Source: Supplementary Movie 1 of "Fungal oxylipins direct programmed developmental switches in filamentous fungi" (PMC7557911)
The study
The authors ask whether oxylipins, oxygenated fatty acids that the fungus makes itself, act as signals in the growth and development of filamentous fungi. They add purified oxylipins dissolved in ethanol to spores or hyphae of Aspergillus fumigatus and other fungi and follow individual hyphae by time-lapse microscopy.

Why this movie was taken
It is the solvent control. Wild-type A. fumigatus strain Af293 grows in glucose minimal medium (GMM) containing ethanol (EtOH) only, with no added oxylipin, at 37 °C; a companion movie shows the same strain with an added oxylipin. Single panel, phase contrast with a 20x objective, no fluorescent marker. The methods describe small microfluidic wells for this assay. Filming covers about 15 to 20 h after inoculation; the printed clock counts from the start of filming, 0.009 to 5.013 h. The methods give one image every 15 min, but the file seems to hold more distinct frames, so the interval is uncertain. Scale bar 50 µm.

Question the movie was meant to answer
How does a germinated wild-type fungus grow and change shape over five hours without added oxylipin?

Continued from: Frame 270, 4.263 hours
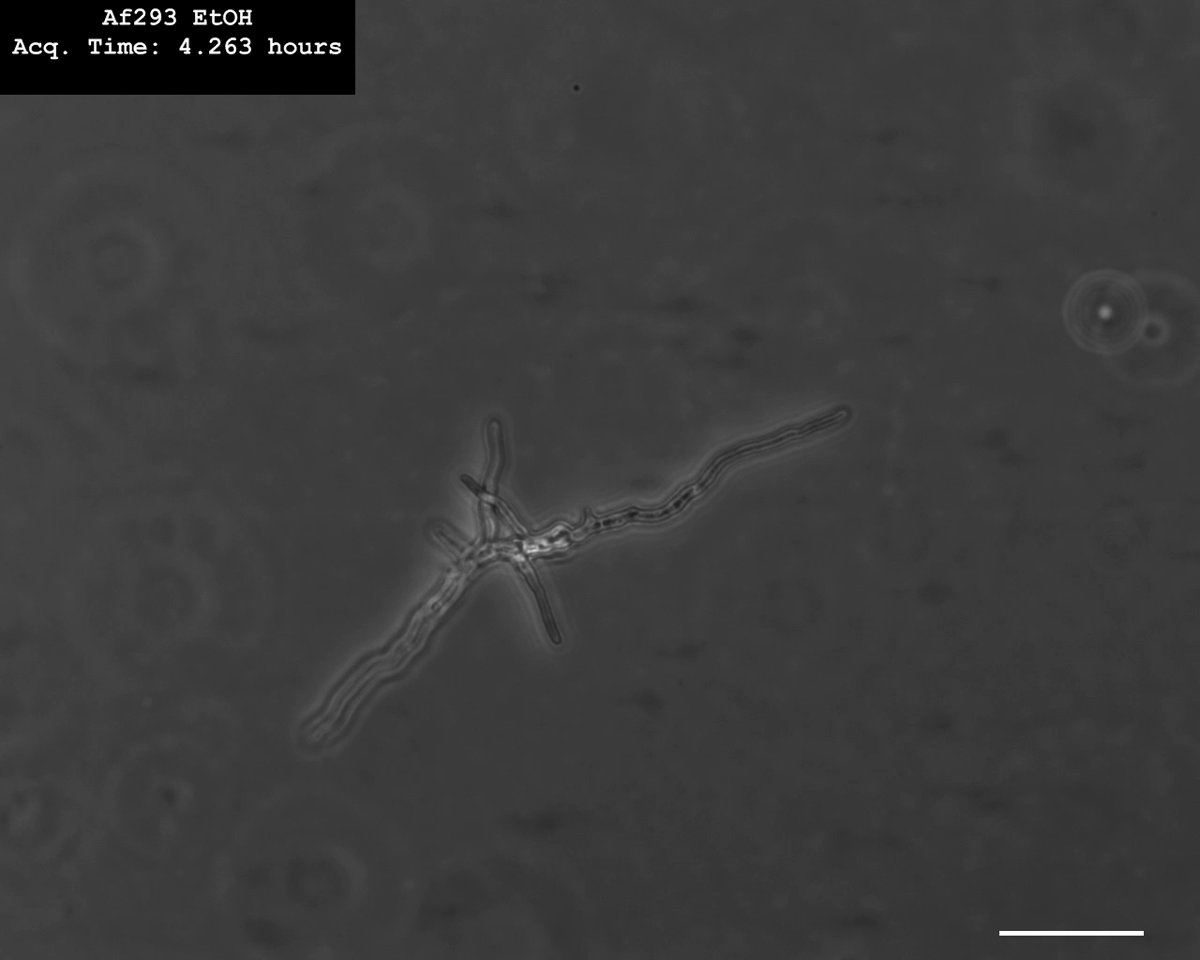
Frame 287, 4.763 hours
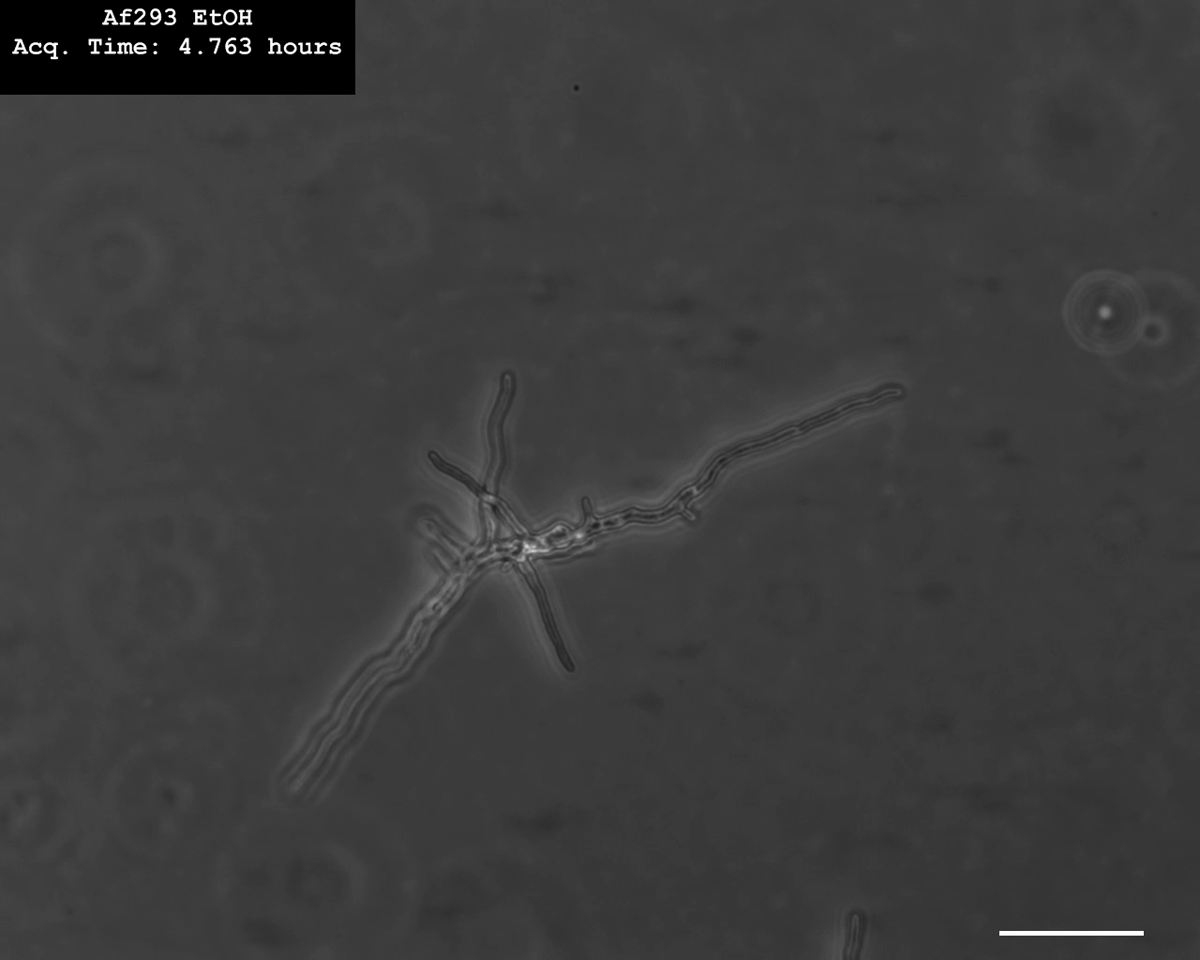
The colony is moving from a branched germling toward a young mycelium: the leading tips extend at nearly matched speed while older hypha keeps opening new apices. The second tube gained about 20 µm and the main tube about 18 µm (roughly 40 and 36 µm/h), so the younger tube's lead was temporary, although the main tip is out of focus. The three established branches added about 11–17 µm each, and summed extension is roughly 110 µm, against about 80 in the previous half hour.

A new branch about 5–6 µm long has emerged at the second tube's outer bend, some 90 µm behind its tip. It arose about 7 µm to the spore side of the new cross-band, roughly half an hour after that band appeared, in the compartment holding the dark bodies. Older, probably vacuolated hypha can therefore still polarize, and a septum probably helped set the site, although one case cannot show cause.

Other apices are opening too. A second outgrowth has risen beside the sixth tip, the second tube's peg has lengthened to about 6 µm, and a small outgrowth has appeared on the main tube next to the second branch's base. The blurred hypha alongside the second tube has grown longer and is now plainly a tip.

Another hyphal tip, probably from a neighbouring germling, has entered the field at roughly 35 µm/h, suggesting such speeds are not peculiar to this colony.

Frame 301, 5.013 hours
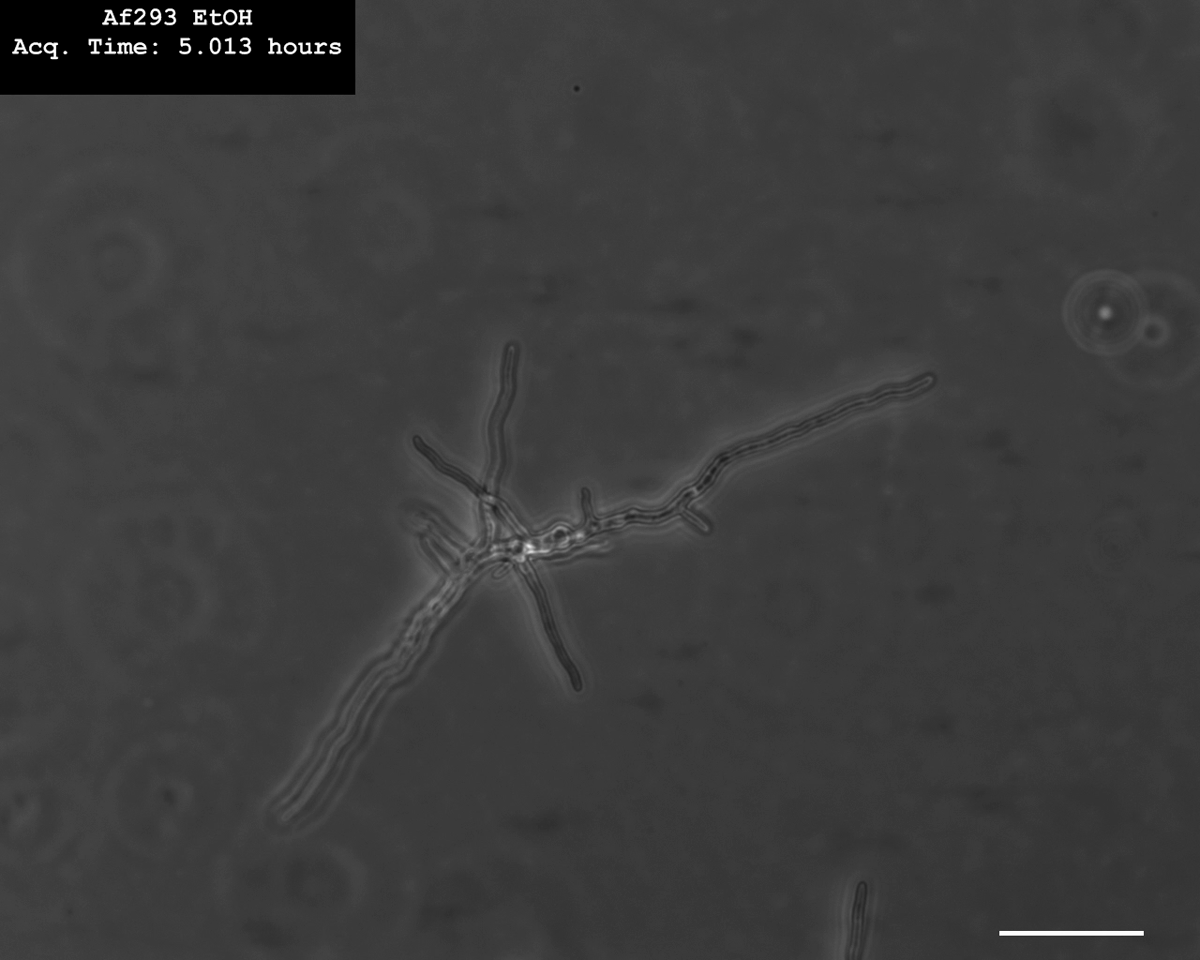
The colony ends the film as a young mycelium whose growth is still accelerating. In 15 minutes the second tube gained about 12 µm and the main tube roughly 11 µm, though its tip is blurred. The three established branches added about 7–10 µm each. Summed extension is near 70 µm, against about 55 per quarter hour before.

The youngest sites are maturing too: the branch at the second tube's outer bend doubled to about 10–12 µm, while the band beside it has not moved. The peg added about 3 µm, and the paired outgrowths advanced by several micrometres. The small outgrowth at the base of the second branch has lengthened to about 5–6 µm, and the blurred hypha alongside the second tube now reaches nearly 30 µm.

From about 48 µm, total hyphal length has reached roughly 550 µm, doubling about every 1.4 h. This fits a growing network feeding more apices, probably with vesicles and wall enzymes. Ethanol therefore permits both fast extension and lateral branching, though one colony cannot exclude a mild solvent effect.

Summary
An *Aspergillus fumigatus* germling grows by adding wall at its hyphal tips, which in filamentous fungi depends on turgor and vesicle delivery, and it spreads by opening new tips in older hypha. At 0.009 h the cell was about 48 µm long, with a main germ tube and a stub opposite, on either side of the probable conidium. Both ends advanced at nearly equal rates to 1.263 h (81 µm), while dark bodies, probably vacuoles, became conspicuous in older hypha on both sides of a fixed cross-band, probably the first septum. Three lateral bulges appeared near the conidium by 1.513 h and a fourth soon after. By 3.013 h two sites were clear branches and the span was about 150 µm. Each original tip sped up, from roughly 15 µm/h to 40 µm/h or more late on, although new tips kept forming. A second cross-band appeared in the second tube by 4.013 h, and a branch emerged close behind it by 4.513 h. By 4.263 h there were six clear tips, and by 5.013 h about eleven, counting short or blurred outgrowths. Total length was then roughly 550 µm, a doubling about every 1.4 h.

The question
Without added oxylipin, the germling first elongates from two opposite tips, then opens lateral sites from about 1.5 h while both original tips continue to extend. It thereby becomes a young mycelium, with narrow hyphae of near-constant width. The movie answers this clearly for one colony. The frames at 0.009 and 1.263 h show the bipolar phase, 3.013 h the early branches, and 4.263 and 5.013 h faster extension and more tips. It answers only partly for the strain: there is one colony, some tips are out of focus, and no ethanol-free culture. Septa are inferred from cross-bands without a wall stain, and any oxylipin effect requires the companion movie and replicate counts.

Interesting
1. Hyphal length per tip was fairly similar at 1.263 h (about 40 µm) and 5.013 h (about 50 µm), although tip number rose several-fold. Branching may keep pace with the supply of growth material. Confidence is low to moderate, because counting bumps changes the ratio. Many colonies tracked in three dimensions, at several glucose levels, would test it.

2. Branches arose beside both probable septa: two flanked the first, and one emerged about 7 µm behind the second half an hour after it formed. In contrast, the bumps beyond the bend and on the second tube stalled for roughly two hours or more before resuming. Septa may favour prompt outgrowth, yet the bend branch grew promptly without a visible band. The positions and pauses are fairly certain, the cause is a guess. A septum stain with tagged polarity proteins and a vesicle marker could separate septal control from low supply.

3. The main tube rotated away from the branching side and, despite a brief swing back, its stretch near the bend ended about 20° displaced. This partly revives pushing by growth or uneven wall expansion, but drag or tilt remains possible. Confidence is low. Wall-bound beads, anchored hyphae and stopped flow would distinguish these.

